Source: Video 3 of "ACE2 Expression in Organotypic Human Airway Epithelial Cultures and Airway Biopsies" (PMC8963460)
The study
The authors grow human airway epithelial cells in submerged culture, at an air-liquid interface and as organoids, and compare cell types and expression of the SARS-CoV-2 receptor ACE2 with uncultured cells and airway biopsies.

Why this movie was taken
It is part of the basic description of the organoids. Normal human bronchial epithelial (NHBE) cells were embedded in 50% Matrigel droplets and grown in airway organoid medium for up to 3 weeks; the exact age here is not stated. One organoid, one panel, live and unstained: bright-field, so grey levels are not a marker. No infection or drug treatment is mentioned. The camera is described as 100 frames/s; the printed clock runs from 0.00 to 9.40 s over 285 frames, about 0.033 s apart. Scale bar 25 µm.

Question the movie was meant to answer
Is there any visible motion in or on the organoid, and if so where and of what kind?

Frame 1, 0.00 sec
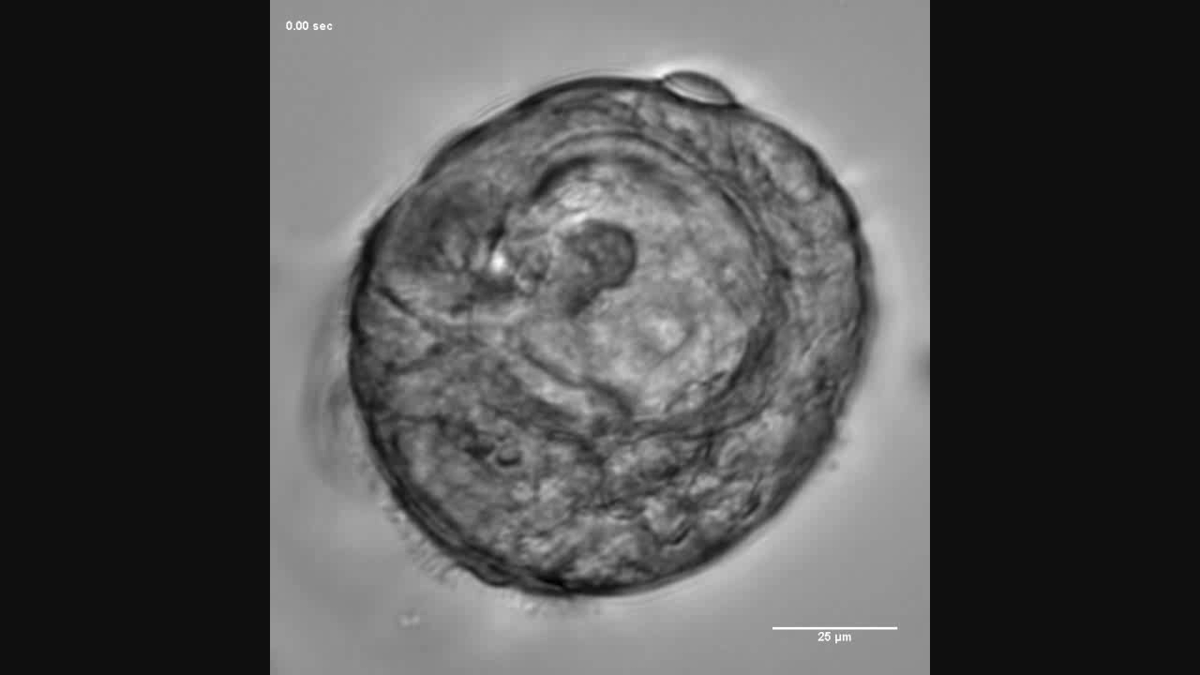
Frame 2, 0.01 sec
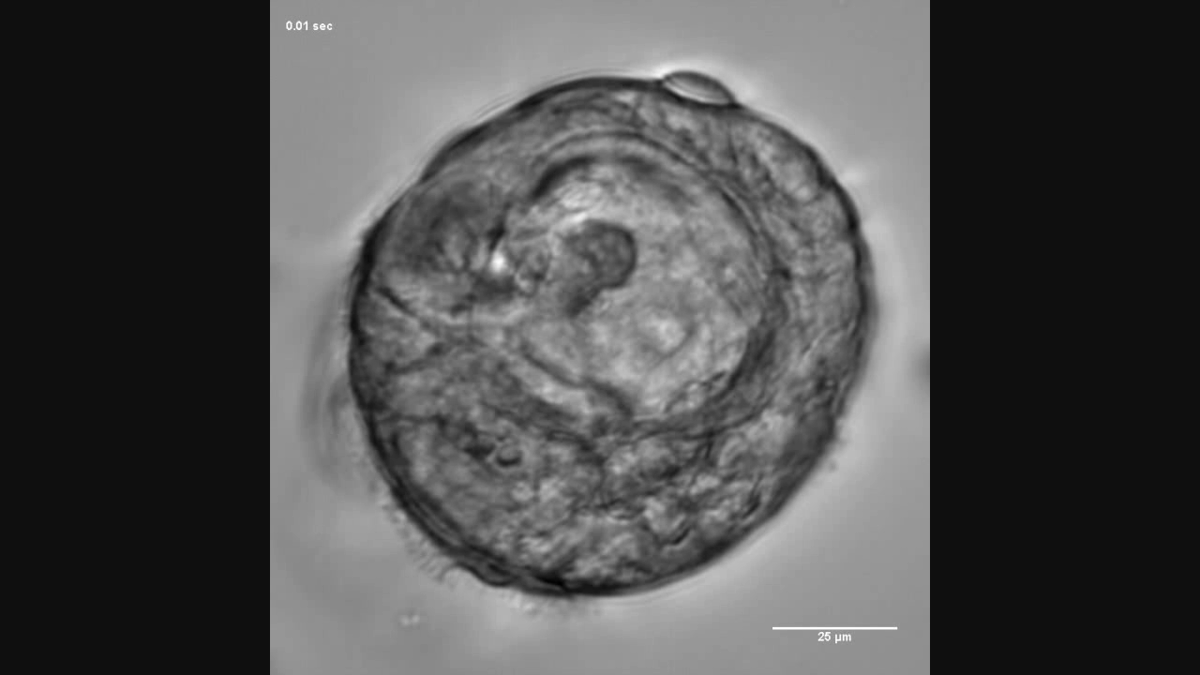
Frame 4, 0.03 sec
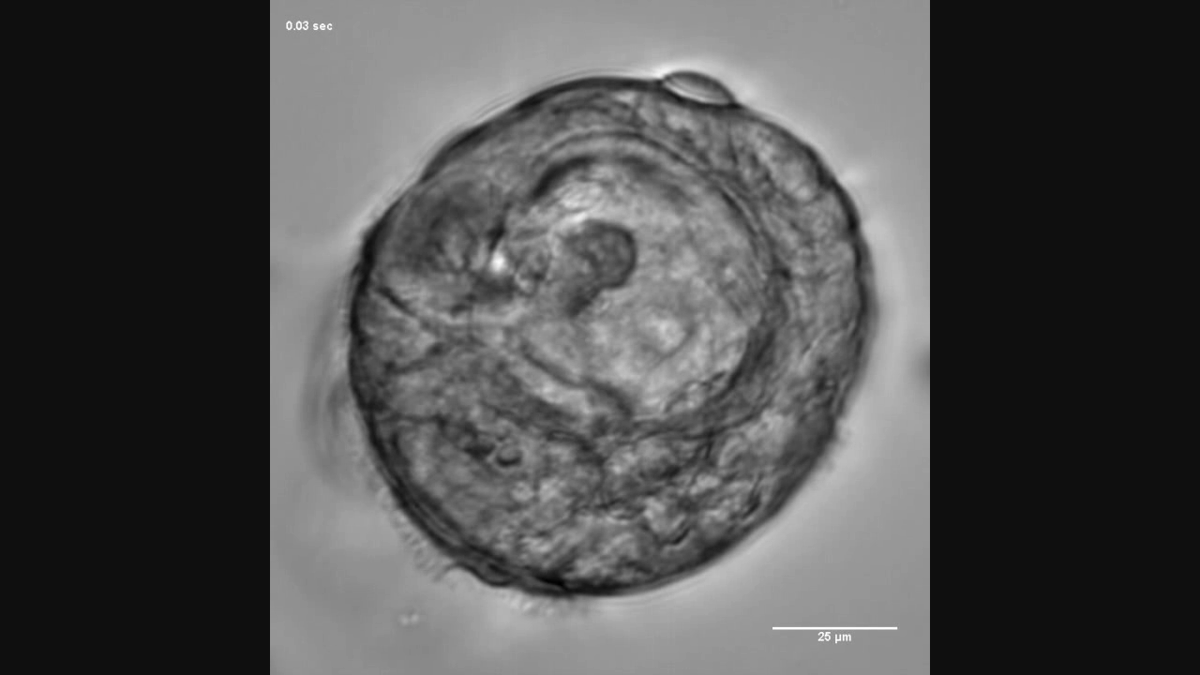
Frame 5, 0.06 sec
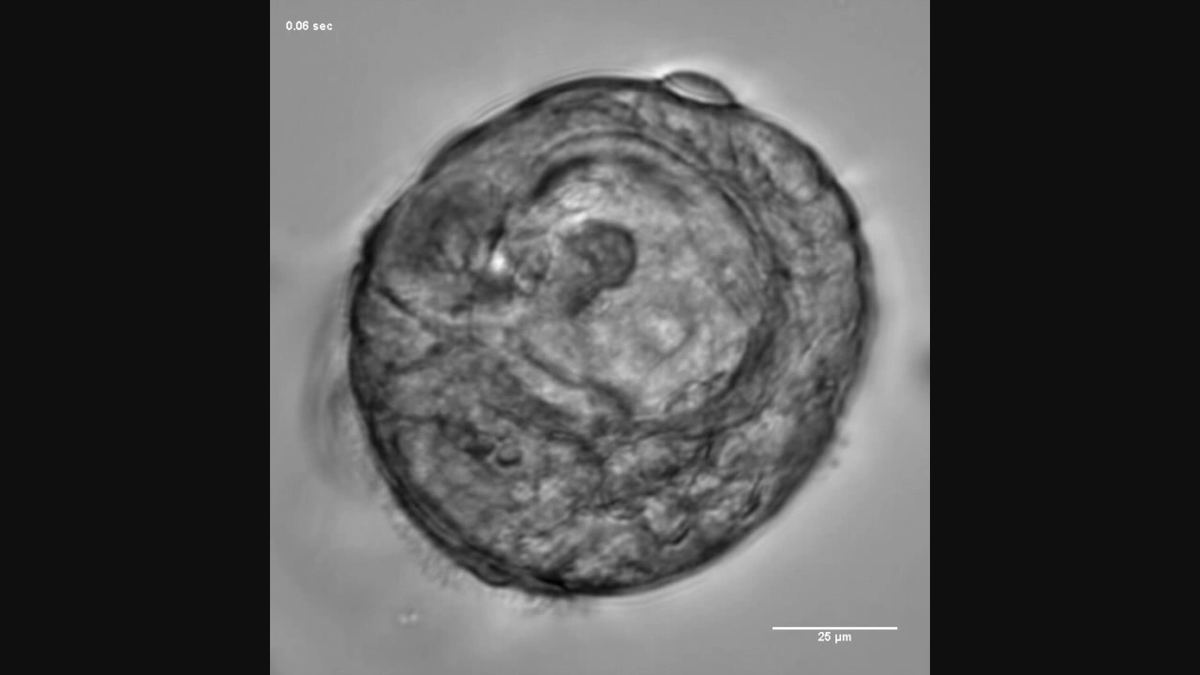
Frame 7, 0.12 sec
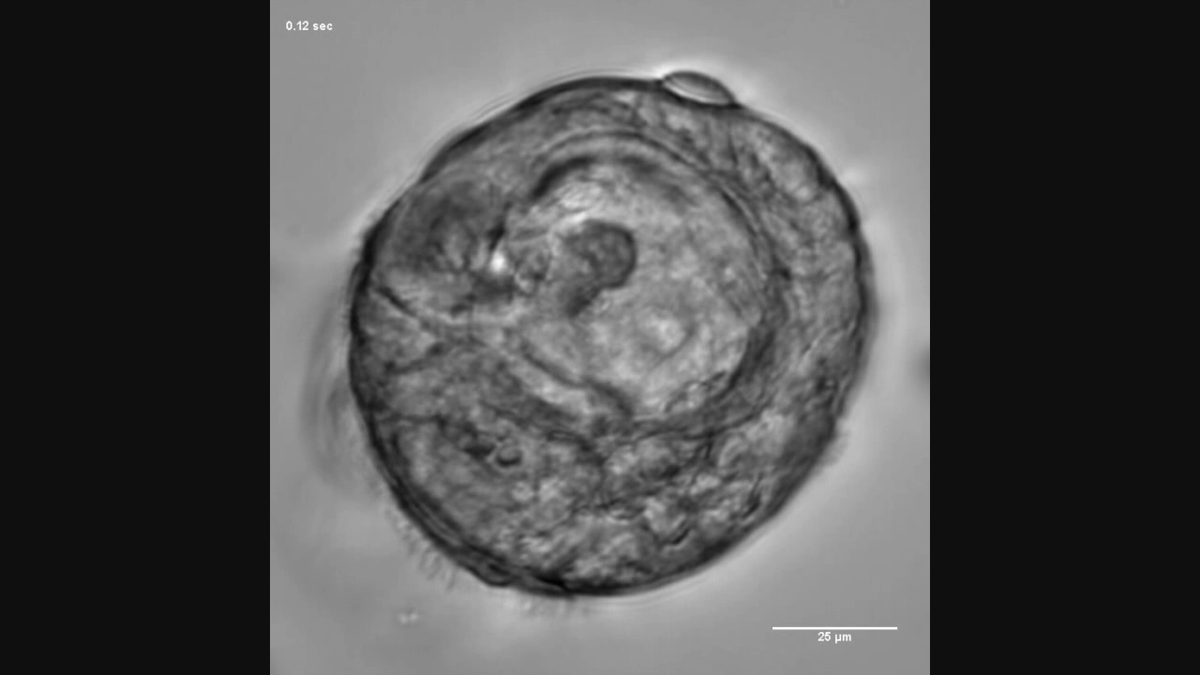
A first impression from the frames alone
Motile cilia beat on the outside of a Matrigel-embedded bronchial organoid, over only part of its surface. Frames and notes: hairs about 5–6 µm long change pose from frame to frame over a fixed stretch of wall, and the notes measured regular returns at 4.7–6.4 per second. The kymograph shows a flickering band just outside a wall that does not move. Established: airway organoids in Matrigel usually face their apical side inward, though inverted polarity occurs. Inference: polarity is mixed within one organoid, so some apical surface, and any apical receptor on it, may face the medium or gel. The background does not mention this. Bare regions may simply carry cilia outside the focal plane.

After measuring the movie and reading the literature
Cilia beat on outside of airway organoid
A ball of lab-grown human airway cells carries beating hairs on part of its outer surface, and perhaps a few inside; the source paper already reports this as "bipolar" organoids.

Missing tests first: this movie has no marker and no z-stack, so ciliary identity, apical polarity and the hidden surface cannot be tested here. The count is one organoid in one plane.

The organoid is a thick-walled ball with an internal cavity. Its wall is still, drifting 0.08 pixel or less. Just outside the wall, at left, lower left, below and at one separate lower-right spot, fine hairs change position from frame to frame. The moving band is 4.1-5.5 um wide at half maximum. Except on the uneven left flank, its main stretches vary roughly 7 to 17 times more than the top and right edges. My first rhythm measure could not tell signal from background, so I replaced it. On the new one, the lower-right patch beats clearly at 6.5 Hz, while the lower left (5.3), bottom (4.6-5.0) and left (3.7, 5.6) show weaker, mixed peaks; still regions show none. These are ordinary features of motile cilia (established knowledge).

The first reader worried that bare regions might be out of focus. The top is not: it is as sharp as the beating sectors. The far right edge is soft, so bareness there is open. In this plane 33-44% of the outline beats.

Three inner patches beside the lumen, missed by the first reader, pulse at 3.1, 3.6 and 4.6 Hz with harmonics, far above control boxes. Cilia facing the cavity are likelier, but surface cilia seen through the body remain possible.

Outward cilia appear in 3 of 4 other movies: two native clusters and one stained organoid with discrete acetylated-tubulin tufts. Video4 is face-on and undecidable.

The observation and its reading hold, and they are the authors' own result. The Results section cites this video for "beating cilia oriented toward both the outer surface of the organoid and the lumen", calls such organoids "bipolar" and rarely reported, and adds that mucin secretion is bipolar. The Discussion calls this unexpected and suggests Matrigel mechanics; the cause is untested here too. Figures 1E, 4D and S1C show outer and inner apical products. The receptor implication is also covered, with a caution that surface ACE2 is unconfirmed. Outward airway cilia are well known elsewhere, including sporadic cases within matrix.

Only local beat rates and an outline fraction for one organoid are added, too little for a new claim. Verdict: real, correctly read, already in the source paper.

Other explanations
1) Compression, drift or focus flicker: drift 0.08 px or less, top edge sharp and still, control peaks 1.2-1.8; under 1%. 2) Non-motile projections shaken by flow or neighbours: local rates differ over a still wall; about 1%. 3) Full inversion with all bare sectors merely out of focus: against, the sharp still top and discrete tufts in Video5; for, soft right edge and unseen planes; about 15%. 4) Inner patches are cilia on the near or far outer surface seen through the body: not excluded, and Video4 shows that face-on patches can look like this; about 30%.

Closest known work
Nearest: PMC8963460, the source (opened): same movie, observation and interpretation; left as new only the rates and outline fraction for one organoid. PMC9089294 (opened): cites earlier sporadic apical-exposed airway organoids in matrix and a PureCol-Matrigel mix with about 60% apical-out; its own are matrix-free. PMC5364668 (opened): nasal explant spheroids with cilia outside, about 9 Hz. PMC10762242 (opened): apical-out nasal organoids in a different gel; says Matrigel ones are usually basal-out. PMC11714201 (opened): apical-out bronchial organoids in 5% Matrigel. PMC10220522 (not opened; abstract): apical-out airway organoids. Zhou et al. 2018, cited by the source for bipolar organoids, was not read: PMC6042130, recalled as its id, was unavailable.

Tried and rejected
Frame repeats, drift and defocus as causes: none explains the band. Peak-over-median periodicity: background scored as high, replaced by local prominence with control boxes. Inner against outer rates: ranges overlap, three inner patches only. Direction of cilia in Video4: undecidable. Video2 rates (3.1 and 7.4 Hz, prominence about 16, 136 frames): not compared with the main movie. Video1 rim: seen by eye only, because the cluster moves as a whole.

